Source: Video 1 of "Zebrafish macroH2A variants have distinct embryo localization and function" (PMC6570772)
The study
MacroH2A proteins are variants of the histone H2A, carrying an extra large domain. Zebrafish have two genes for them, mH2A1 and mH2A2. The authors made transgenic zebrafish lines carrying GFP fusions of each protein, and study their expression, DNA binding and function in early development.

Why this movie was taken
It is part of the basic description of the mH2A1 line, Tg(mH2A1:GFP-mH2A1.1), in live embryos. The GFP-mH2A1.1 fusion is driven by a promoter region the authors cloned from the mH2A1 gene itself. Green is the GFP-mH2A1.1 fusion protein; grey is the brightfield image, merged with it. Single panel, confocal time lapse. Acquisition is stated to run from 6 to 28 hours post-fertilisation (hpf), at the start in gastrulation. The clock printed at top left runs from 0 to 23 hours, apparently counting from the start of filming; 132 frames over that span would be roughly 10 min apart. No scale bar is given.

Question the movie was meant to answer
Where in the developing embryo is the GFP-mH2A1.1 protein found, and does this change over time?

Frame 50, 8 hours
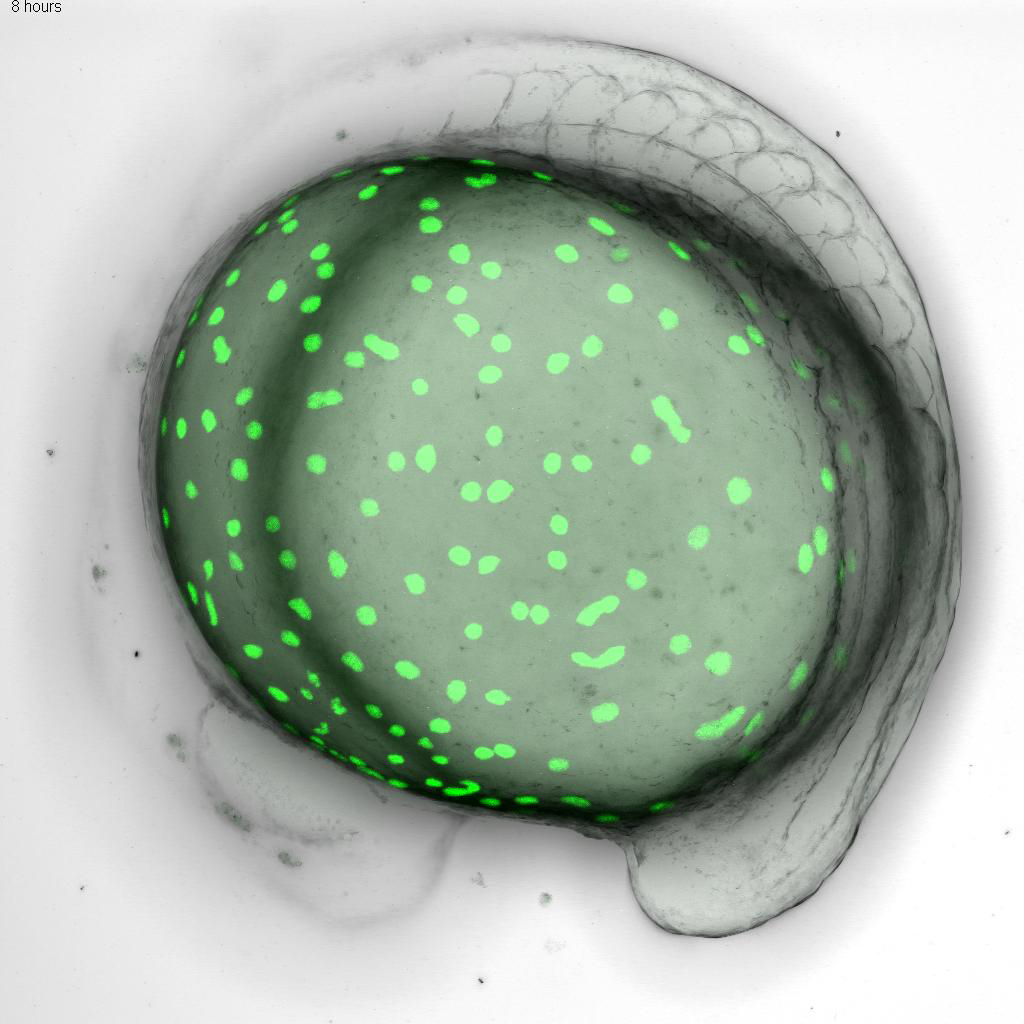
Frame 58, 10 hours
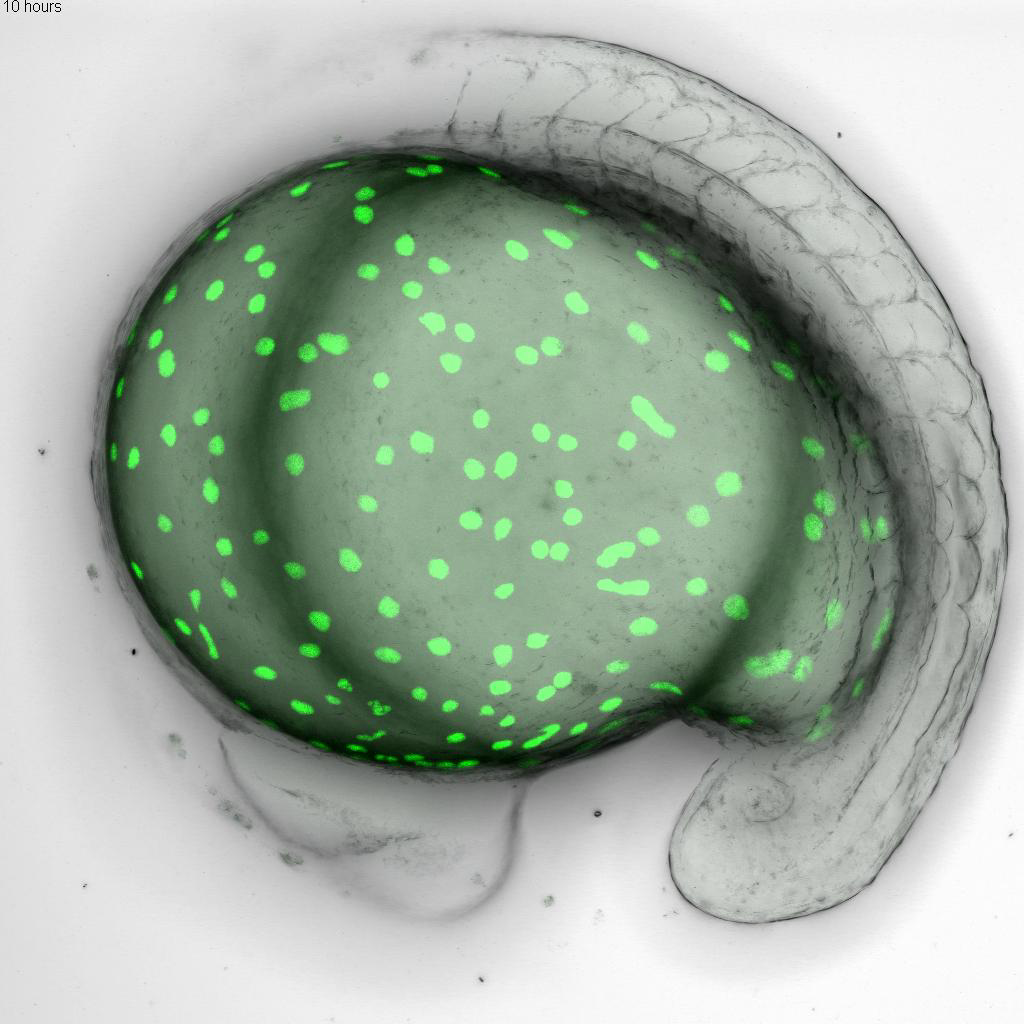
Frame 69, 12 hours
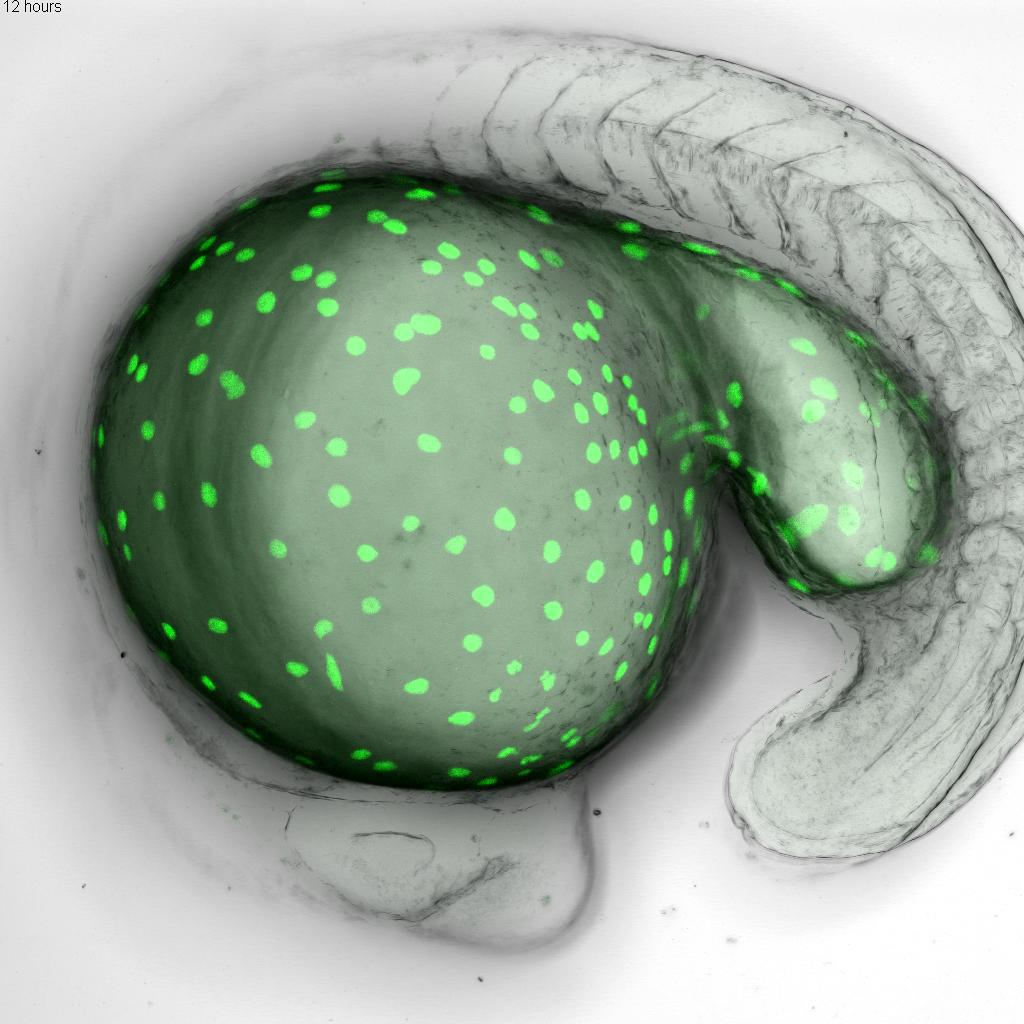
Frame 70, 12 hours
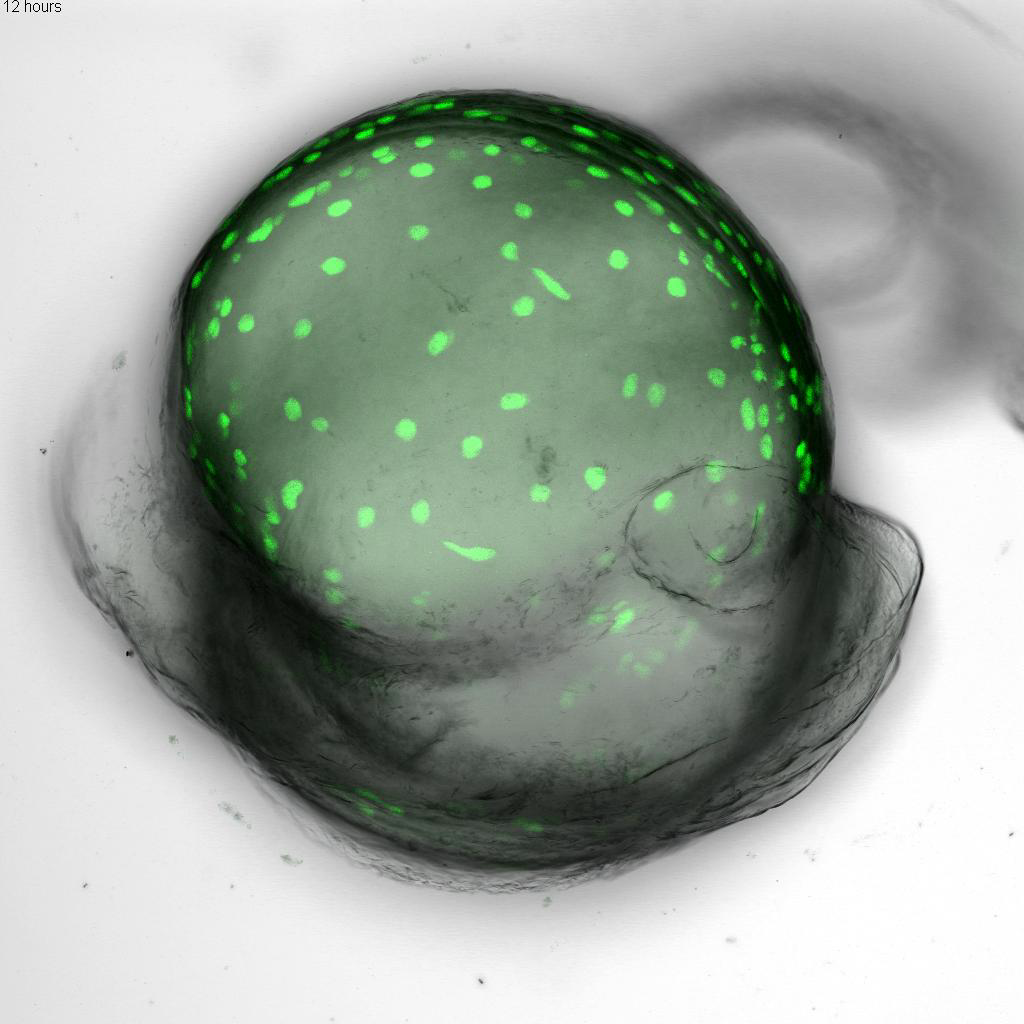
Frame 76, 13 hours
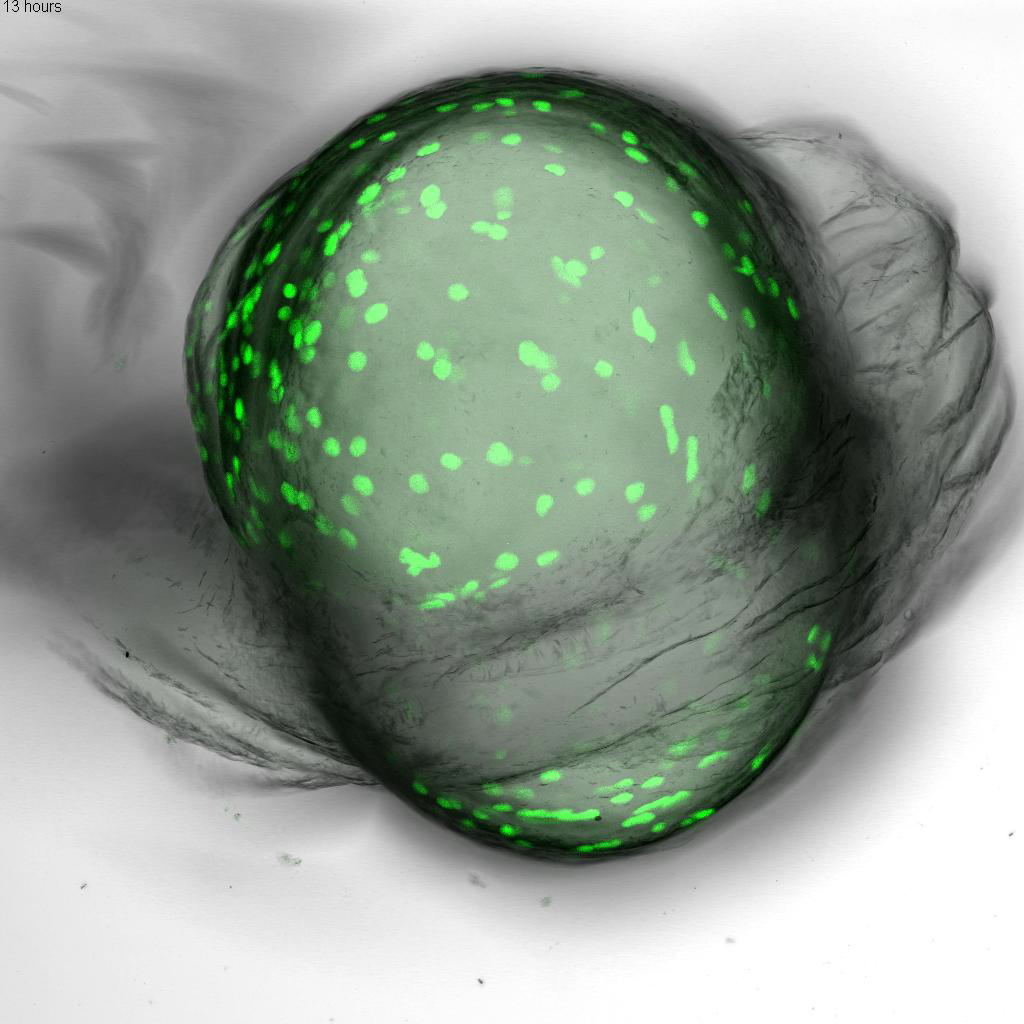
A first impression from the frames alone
Syncytial nuclei cross the groove from yolk ball to yolk extension as the neck narrows. Seen: nuclei that start on the ball side of the groove end on the extension side, and others bunch and become streak-like at the neck. The anterior and posterior nuclei separate, which rigid turning cannot produce. Inference: either syncytial cortex flows posteriorly into the extension, or the constriction travels anteriorly over a fairly static surface. The extension is often attributed to squeezing by surrounding tissue. Nuclei marked by this line could act as tracers to test whether the syncytium also takes part. A slow roll is superimposed, so the amount of true flow is uncertain.

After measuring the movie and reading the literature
Yolk neck sweeps forward over syncytial nuclei
In one zebrafish embryo, as the round yolk pinches into a ball and a tail-side extension, the pinch passes headward over at least three nuclei of the yolk's surface layer, which mostly keep their neighbours and show little sign of streaming backward.

What this movie cannot settle comes first: it is one embryo in one flattened view, so true three-dimensional strain is untested, and nothing in it tests what applies the force.

Between the 10 and 12 hour marks the yolk is pinched into a ball and a posterior extension. The mH2A1 line marks nuclei of the yolk syncytial layer, which serve as tracers. Do they cross the pinch, and does the layer stream backward or the pinch move forward?

The crossing is real but the count is small. Three nuclei (117, 86, 111) change side, the first by a wide margin, the other two by 15-17 px. In a strict census, all 3 usable ball-side nuclei near the groove came closer to it between frames 58 and 67, 1 of 3 ended more than 8 px past it, and 0 of 4 extension nuclei came back. Nucleus 117 falls outside that census because the trace ends above it, but is plain by eye. Tracking steps are below neighbour distances.

Two measurements disfavour a backward stream. Near the groove, spacing along the axis has a median ratio of 0.95 (11 pairs), while spacing around the neck falls to 0.69 (12 pairs). And 8 of 8 extension nuclei moved within 3-22 px of the nearest reliable trunk patch, mostly lagging ballward rather than running ahead. Meanwhile the groove moves headward on screen. I infer that the constriction advances over the surface and converts ball into extension.

Other results limit this. Two of 11 axial pairs stretched by more than 15%, and 20% of neighbour pairs near the groove changed, so a little flow or shear remains possible. Ventral nuclei move much more than lateral ones, so the surface is not static. Nuclear width around the neck falls by 18%, which may be perspective or real squeezing, so the amount of convergence is uncertain. Some streak-like nuclei were already long. Some trunk patches match only moderately.

A second embryo (Video 3) shows the groove advancing in brightfield without labelled nuclei, so the nuclear result is unreplicated here.

The source paper uses the movie for expression only; Figs 2-5, Fig. S2 and the supplement text show no tracking. The nearest opened paper, PMC2198918, shows that syncytial rbp4 is needed for a full extension. It cites a 2006 study of forward movement of overlying cells that I could not read. What remains is a modest measurement on a known event, to be tested with z-stacks of immobilised embryos.

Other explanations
1. Posterior cortical flow of YSL into the extension (about 18%). For: nuclei move right on screen; 2 of 11 axial pairs stretch. Against: 8 of 8 extension nuclei accompany the trunk or lag it, median axial ratio 0.95. A flow below the scatter is not excluded.
2. Rigid roll or foreshortening alone (about 12%). For: a roll is present; nuclear width shrinks 18%. Against: a rigid turn cannot carry a nucleus across a groove in the same surface, and displacement differs across the ball.
3. Movement of an optical shading band, not the groove (about 5%). For: the dark band is refraction and depends on view; the traced crossings of 86 and 111 are only 15-17 px. Against: the silhouette notch moves too and 117 ends well inside the extension.
4. Identity swaps: unlikely.
Whether YSL actomyosin, skin or trunk makes the constriction: untested.

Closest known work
PMC2198918 (opened) is the nearest: YSL knockdown of rbp4 shortens or abolishes the yolk extension. Same: the structure and YSL participation. Different: fixed or endpoint morphology; no live tracking of YSL nuclei across the groove in the passages read. It cites Lyman Gingerich et al. 2006 (Dev Dyn) for posterior-to-anterior migration of cells between EVL and YSL linked to extension formation; that paper was not found or read and could describe the same event. Virta and Cooper on yolk extension mechanics is a memory lead only; search did not find it. PMC5483031 (opened): yolk sac senescence, not related. Left as new, against what was read: the direction and spacing measurements on YSL nuclei.

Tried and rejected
Automatic crossings of 84, 178 and 154 were dropped for a weak groove trace. Nucleus 138 by the notch was set aside as ambiguous (silhouette edge). The first trunk tracking gave poor matches far posteriorly (0.25-0.34) and was replaced by more patches with a 0.5 cut-off. The earlier statement that axial spacing never changed beyond 20% was wrong for all pairs (range 0.80-1.33) and is withdrawn. Streaks as a sign of new stretching: rejected for nuclei 68 and 113. A 3D rigid fit was not attempted for want of depth.

